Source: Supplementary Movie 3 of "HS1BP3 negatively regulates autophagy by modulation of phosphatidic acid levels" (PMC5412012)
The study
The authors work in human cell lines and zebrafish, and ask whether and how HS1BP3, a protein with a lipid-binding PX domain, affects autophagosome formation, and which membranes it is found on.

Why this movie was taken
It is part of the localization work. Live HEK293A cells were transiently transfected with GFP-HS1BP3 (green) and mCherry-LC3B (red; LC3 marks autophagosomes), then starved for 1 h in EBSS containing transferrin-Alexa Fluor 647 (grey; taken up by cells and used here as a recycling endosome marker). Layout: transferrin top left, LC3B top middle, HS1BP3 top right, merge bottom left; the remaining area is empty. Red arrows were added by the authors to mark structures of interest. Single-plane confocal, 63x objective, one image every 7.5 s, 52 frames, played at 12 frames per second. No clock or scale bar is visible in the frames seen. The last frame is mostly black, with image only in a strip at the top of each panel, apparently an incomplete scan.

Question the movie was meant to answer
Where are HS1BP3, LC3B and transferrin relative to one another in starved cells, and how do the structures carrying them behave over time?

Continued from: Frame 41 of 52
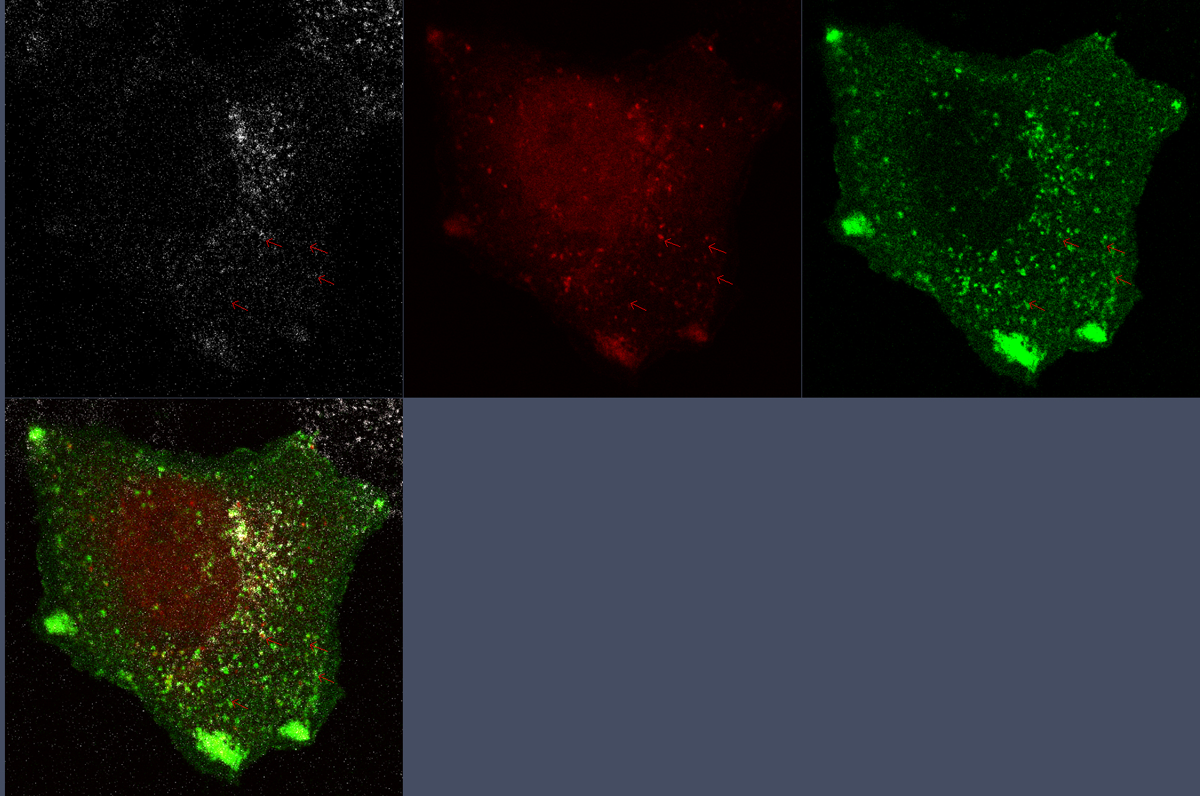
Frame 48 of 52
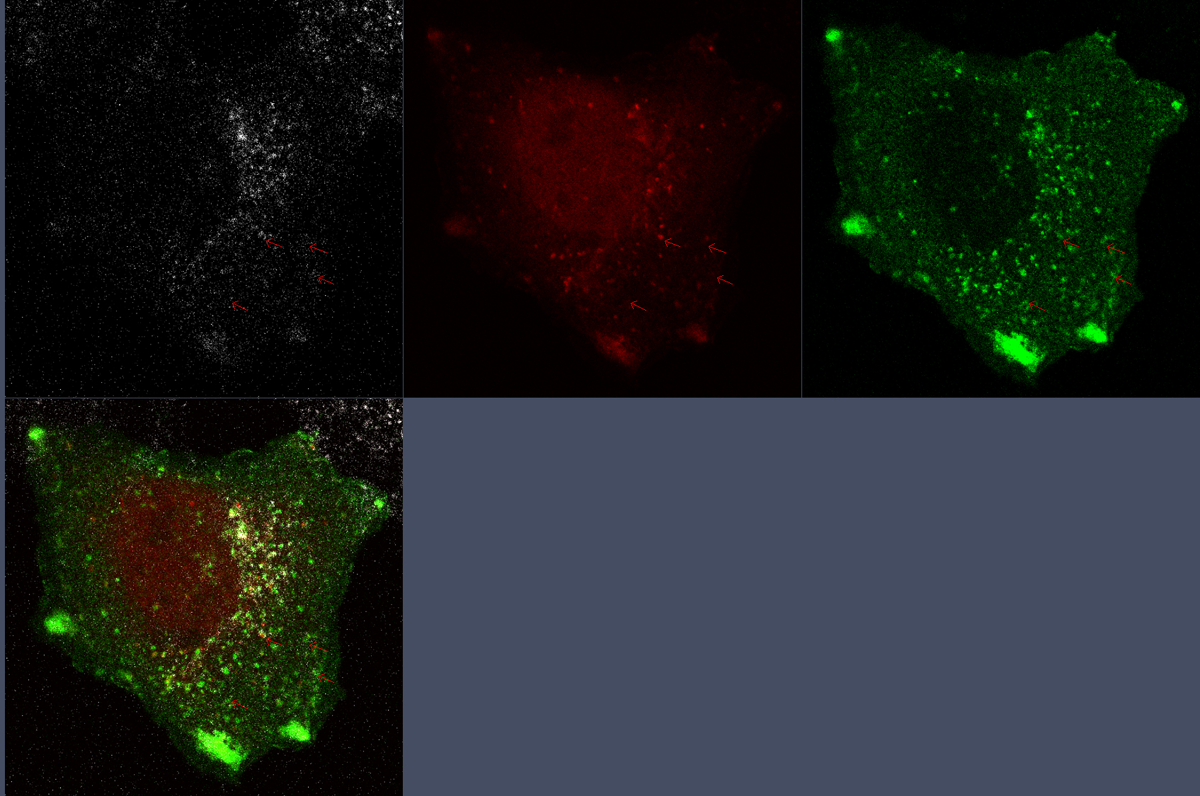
The cell's vesicle traffic has probably not changed; the optical section has drifted slowly back up toward mid-nuclear height over the whole 52 s. HS1BP3 puncta over the nucleus and in the periphery fade gradually, and LC3B stands out more in the nucleus than around it. This repeats the slow drift of the first minutes, so it argues against HS1BP3 release from vesicles or LC3B nuclear import. The transferrin band along the nuclear edge remains, a lasting membrane population there, probably recycling carriers or tubules, though its continuity is still unresolved.

The one structure that visibly changes shape is the HS1BP3 thread at the lowest arrow, which curls from a bent arm into a small hook over this interval. With the focus changing only slowly, at least part of this is probably real bending of a membrane tubule. Its LC3B and transferrin are now too weak to say whether they still share it.

Beside the nucleus, transferrin and HS1BP3 remain together after nearly 6 min, with the densest transferrin spot unmoved. LC3B puncta still border this compartment and the nearest arrow, and the corner clusters stay fixed. No autophagosome can be followed forming.

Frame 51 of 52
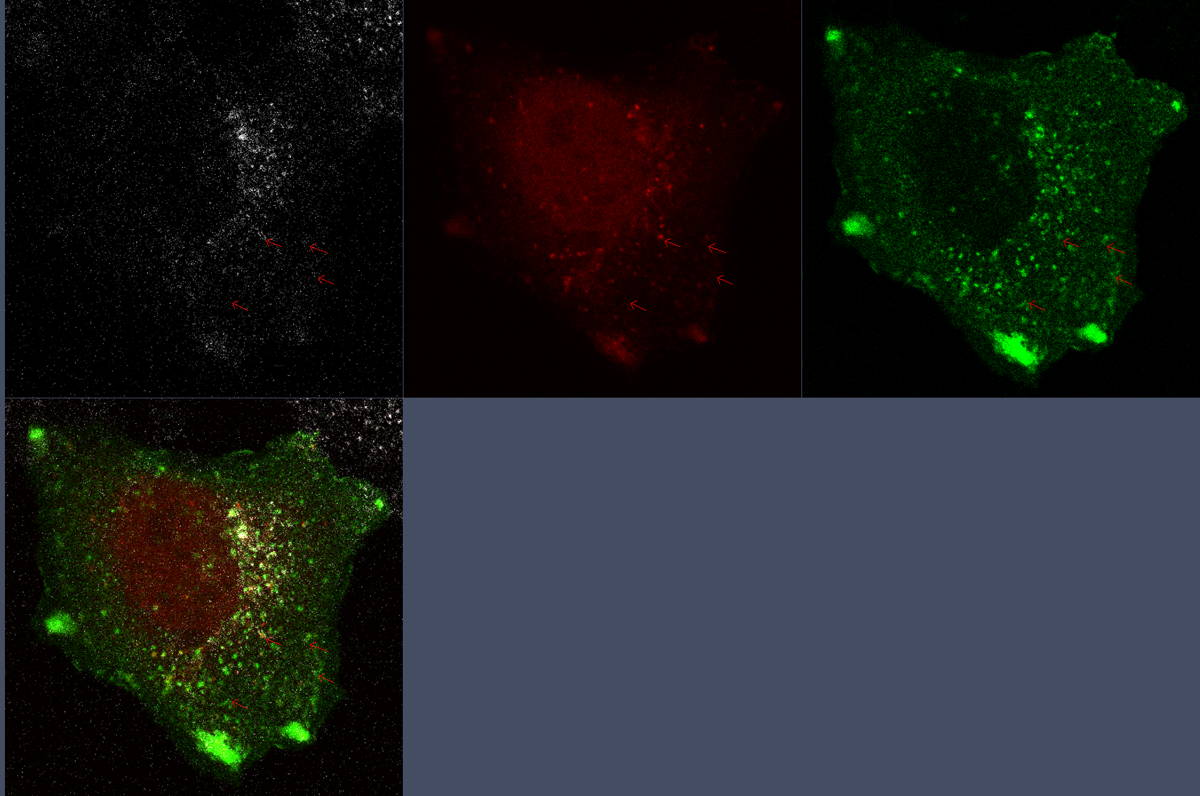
The starved cell does not visibly change its membrane traffic over these 22 s or so, and this last complete image is enough to say what the movie supports. The bright transferrin- and HS1BP3-positive structures stay at the nuclear edge and the puncta around them hold their positions, so their association spans the full recording of just over 6 min. HS1BP3 is therefore probably on recycling endosomes, or on vesicles held among them, in addition to the cytosol and many transferrin-poor vesicles.

LC3B puncta still border this region and sit by the nearest arrow, where transferrin and HS1BP3 stay within about a punctum's width, and many vesicles below the nucleus carry both LC3B and HS1BP3. This places HS1BP3 where recycling membrane could feed autophagosomes, but the movie shows no transfer, fusion or autophagosome birth, and cannot tell whether HS1BP3 promotes or restrains the process. The hooked HS1BP3 thread at the lowest arrow remains. HS1BP3 puncta over the nucleus fade a little further, consistent with continued focus drift or bleaching. The fixed corner clusters may still reflect overexpression.

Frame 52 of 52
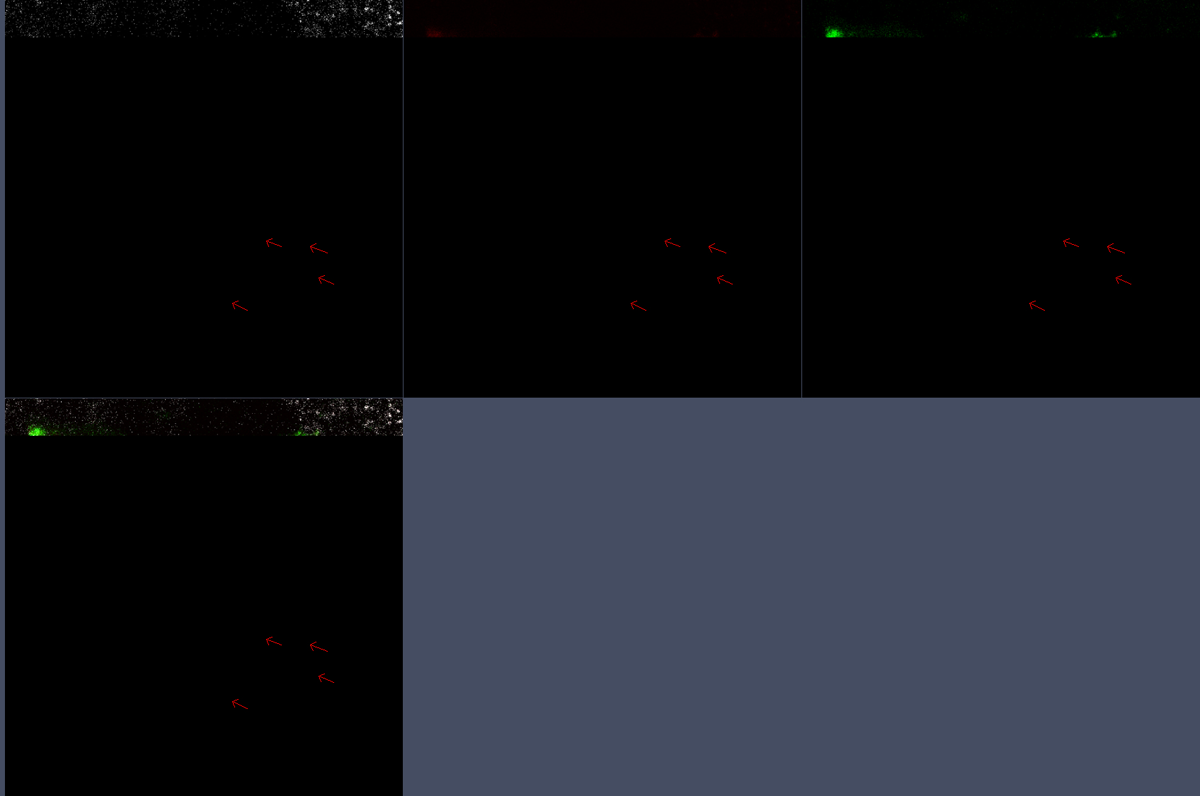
Nothing biological can be read into the sudden loss of signal. The scan stopped early, so the cell's nucleus, recycling compartment and arrowed vesicles were not recorded, and the last evidence about them remains the previous image.

The scanned strip catches only the upper edge of the starved cell and its surroundings, and these look unchanged over the final 7.5 s. HS1BP3 still marks the compact cluster at one upper corner and the small spots at the opposite upper edge, with faint LC3B at both. This fits the fixed, tethered or aggregated behaviour of the corner clusters seen throughout. The neighbouring cell still holds bright transferrin-filled spots without visible HS1BP3 or LC3B, so labelled transferrin remains inside cells at the end.

The conclusion therefore stands: HS1BP3 stays closely associated with juxtanuclear transferrin-bearing membranes and shares some vesicles with LC3B, but its effect on autophagosome formation must come from other experiments.

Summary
In starved cells generally, LC3 is lipidated onto growing autophagosomes, and recycling endosomes can act as a platform for this (PMC5896254). HS1BP3 could bind either compartment through its lipid-binding PX domain. At the start, this cell already holds many LC3B puncta, HS1BP3 on vesicles and in the cytosol, and transferrin gathered beside the nucleus. Over the next 6.25 min it keeps this arrangement almost exactly. Over each 52 s or so at steady focus, at least 95% of the bright HS1BP3 and LC3B puncta tracked stay within a punctum's width of their place, and practically no LC3B punctum appears or vanishes, so no autophagosome can be followed forming. The large HS1BP3- and LC3B-rich corner clusters are also fixed. The clearest change of shape is an HS1BP3 thread at the lowest arrow, which first leads toward the nucleus and later bends into a hook. Vesicles and nuclear outline change together as the focal plane drifts upward until 4 min, jumps back over about 20 s and then creeps upward again. With bleaching, this explains most intensity shifts without recruitment or loss. The final scan is incomplete.

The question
The movie answers this partly. Beside the nucleus, about 70% of HS1BP3 puncta coincide with transferrin, against about 20% expected by chance, through the focus changes (frames 1–10, 16–25 and 36–45), so HS1BP3 is probably on recycling endosomes or vesicles packed among them. Below the nucleus, about 70% of LC3B puncta coincide with HS1BP3 (25% by chance), and this persists; many vesicles still carry mainly one protein. LC3B and transferrin overlap less, about 45% against 25%. The arrows mark small transferrin spots. At three of them LC3B and HS1BP3 start within about a punctum's width; the site nearest the nucleus keeps all three throughout, and two outer spots fade and return with focus. These are probably shared or touching structures, which light microscopy cannot separate. They are parked rather than travelling together, so co-transport is untested. The movie shows neither membrane transfer nor HS1BP3's effect on autophagy.

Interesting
The vesicles here are unusually still. In the paper's two companion movies, of cells expressing Atg16L1 or PLD1 with LC3B, the vesicle pattern beside the nucleus changes much more within about 80 s. HS1BP3 might tether carriers, or this cell could be stressed or its cytoplasm crowded. The stillness is clear, its cause is not; compare vesicle motion across many cells with HS1BP3 low, endogenous and absent.

The HS1BP3 thread at the lowest arrow starts with LC3B and transferrin at its bulb. It may be a recycling tubule linked to an autophagic structure. I am fairly sure it changes shape, less sure that focus plays no part, and unsure of its identity; test with fast volumetric or super-resolution imaging with RAB11, then correlative electron microscopy. A transferrin band along the lower nuclear edge, present throughout, could be examined in the same way.

The corner clusters stay fixed and hold HS1BP3, LC3B and, in some, faint transferrin. LC3B-rich corners also occur in the companion cell expressing PLD1, so they need not depend on HS1BP3 overexpression. They could be tethered vesicles at adhesive corners or aggregates; compare endogenously tagged proteins, photobleaching recovery, adhesion markers and electron microscopy. This cell's periphery also holds less transferrin than its neighbours, but so does that of the companion cell expressing Atg16L1, so an HS1BP3-specific cause is doubtful.

